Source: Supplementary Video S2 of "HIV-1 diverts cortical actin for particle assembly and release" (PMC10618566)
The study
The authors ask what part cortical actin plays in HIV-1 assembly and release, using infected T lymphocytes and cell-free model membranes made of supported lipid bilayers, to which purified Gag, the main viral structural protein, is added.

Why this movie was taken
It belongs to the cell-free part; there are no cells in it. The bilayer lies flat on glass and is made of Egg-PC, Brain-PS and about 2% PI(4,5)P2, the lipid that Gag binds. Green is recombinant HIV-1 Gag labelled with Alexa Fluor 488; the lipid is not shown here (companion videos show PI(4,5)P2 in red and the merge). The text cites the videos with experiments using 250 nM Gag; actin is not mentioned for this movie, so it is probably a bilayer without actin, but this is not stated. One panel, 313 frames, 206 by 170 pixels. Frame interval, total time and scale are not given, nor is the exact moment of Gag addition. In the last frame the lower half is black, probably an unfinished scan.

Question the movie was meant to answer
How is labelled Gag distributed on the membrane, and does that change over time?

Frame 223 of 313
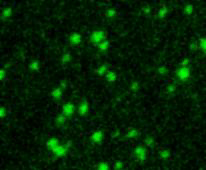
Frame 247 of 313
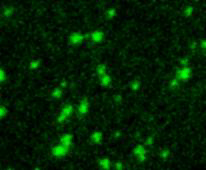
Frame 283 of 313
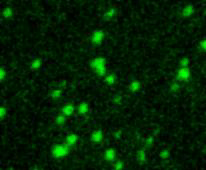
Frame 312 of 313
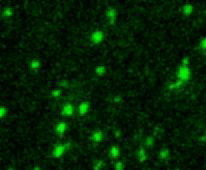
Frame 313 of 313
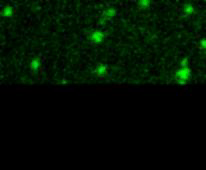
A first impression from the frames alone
A large, long-held assembly breaks loose and hops, with hazy frames between compact stops. One of the brighter bodies holds its site until 274, is compact again lower down at 277, abuts the dim central body at 283 and stands apart at 286 (hazy frames 276, 281 and 288 are from the notes). The body at 286 looks smaller and dimmer than at 277. A big bright body then appears near the left edge at 295-296. It could be the same assembly landing again, although this link is a guess. Alternating haze and compact stops suggests lift-off and re-docking rather than smooth sliding, which would make brief 'visitors' re-docking assemblies instead of new arrivals from solution.

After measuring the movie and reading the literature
Large Gag cluster leaves its site with lipid
On an artificial membrane, one large cluster of the HIV protein Gag that had long stayed in place suddenly left together with its lipid PI(4,5)P2 and then showed up at several other spots, with blurred images in between; whether such clusters generally settle again elsewhere is not shown.

What is not shown comes first. This is one body in one recording. The companion movies are other colours of the same experiment, not repeats. No washout, neutral dye, axial view or single-label control exists. A test of all 26 departures in the movie does not establish that departing clusters re-dock: a same-size newcomer follows in 21, but 15.2 would be expected by chance.

What is seen is clear. A large Gag body that had grown at one place since at least frame 100 steps 11 pixels upward at 275, undiminished, and leaves its site empty. It is hazy at 276, compact at 277-280 with about its old brightness, hazy at 281-282, against the dim central body at 283, apart at 285-286, missing at 287, and a haze lies nearby at 288. A stationary neighbour excludes drift and refocusing. The reader missed the upward step; the dimming at 286 is a single frame and not evidence of lost material.

The lipid channel adds something new. PI(4,5)P2 signal is present at 7 of 7 later compact stops tested, though in only 3 of 5 hazes, and it disappears from the vacated site. Across the movie it falls with Gag at 25 of 26 emptied sites. Bleed-through may contribute up to about 0.6 of the Gag signal, but residents' ratios differ reproducibly (23 residents, r=0.84), and the paper shows lipid clusters with unlabelled Gag. One stop, 280, does not exceed that possible floor.

Of 193 bright visitor detections, 177 carry lipid signal. That argues against lipid-free Gag aggregates from solution. Re-docking assemblies and Gag-coated leftover vesicles would look alike, so the reader's re-docking idea remains possible, not supported over that rival.

Lift-off is favoured: simulated in-plane motion under a line scan gave no hazes as faint as those measured in 200 runs at a similar step size. Frame averaging, which is not documented, could undo this argument. The 295-296 body is as bright as the lost one, but others were moving and it touches the edge; I give the link slightly less than even odds. The 302 visitor is weaker.

The paper shows cluster formation, density, colocalisation and ensemble mobility, and no departure was found. Nearest known is reversible loss of Gag lattices on lipid depletion in cells. What remains new is one spontaneous, lipid-accompanied departure without cells. Its cause is untested.

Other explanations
(1) Fast lateral motion blurred by scanning: FOR, the last frame is an unfinished scan, lipids are fluid (2.4-2.7 um2/s) and bound Gag moves at about 2.8 um2/s without actin. AGAINST, simulated in-plane blur does not make low smooth hazes at the observed step size. The simulation centres the body on the scan, so it cannot test the vanishing at 287, and frame averaging could make smooth haze. 25%.
(2) Unrelated departure and newcomers: AGAINST for 275-280, equal size, simultaneous and in consecutive frames; 5%. For 295-296 serious: one dark-site visitor above 20k in frames 121-273 gives about 0.1 by chance, but from a single event, and other 14-17k bodies move at 285-292. For the other departures, chance newcomers are common.
(3) Shedding of Gag at stops: Gag and lipid both drop from 285 to 286, fitting sampling or focus better. 10%.
(4) Leftover vesicles coated by Gag: preparation uses 30 nm vesicles with washing; none obvious before Gag, but that channel is then too bright to exclude them. Concerns what the body is, not its movement. 30%, open.
(5) Bleed-through makes all of the red signal: see ratios above; 10-12%.
(6) Drift, focus jump, repeated frame: excluded.

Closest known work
PMC5495570 (opened, passages), nearest: pre-assembled Gag lattices leave the plasma membrane reversibly when PI(4,5)P2 is depleted in cells. Same: large assemblies are not permanently anchored. Differs: cells, enforced depletion, myristoylated Gag. Left as new: one spontaneous departure on a cell-free bilayer, myr(-)Gag, with lipid followed at the stops.
PMC5180241 (opened, passages; same group): Gag self-assembly clusters and traps PI(4,5)P2 on SLBs; cites Gag multimers at 0.01 um2/s at most. Same system; no detachment in the passages read.
PMC8262684 (opened, passages): Gag multimerisation promotes PI(4,5)P2 clustering on GUVs; no detachment in passages read.
PMC4671060 (opened, passages): single C2 domains hop by bulk excursions and rebind. Same kind of motion; single proteins.
PMC8421089 (opened, passages): review of virus-particle residence, detachment and hopping; not Gag grown on a bilayer.
PMC8517973 (abstract only): membrane-bound vesicles diffuse on bilayers; relevant to rival 4.

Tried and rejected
Generalising re-docking from all departures: 21 of 26 against 15.2 expected, too weak. 5 of 26 had no same-size newcomer. Identity of the 295-296 body by brightness: suggestive only, edge-clipped. Single-frame PI(4,5)P2/Gag ratio as fingerprint: scatters 0.43-1.43, too noisy. Haze lipid at 276 and 290: not detected. Visitors without detected lipid: 16 of 193. Vesicles before Gag: insensitive. First departure counter repeated events, replaced by a deduplicated one. Rise of visitors above 12k after 274: first bin is mostly the released body.

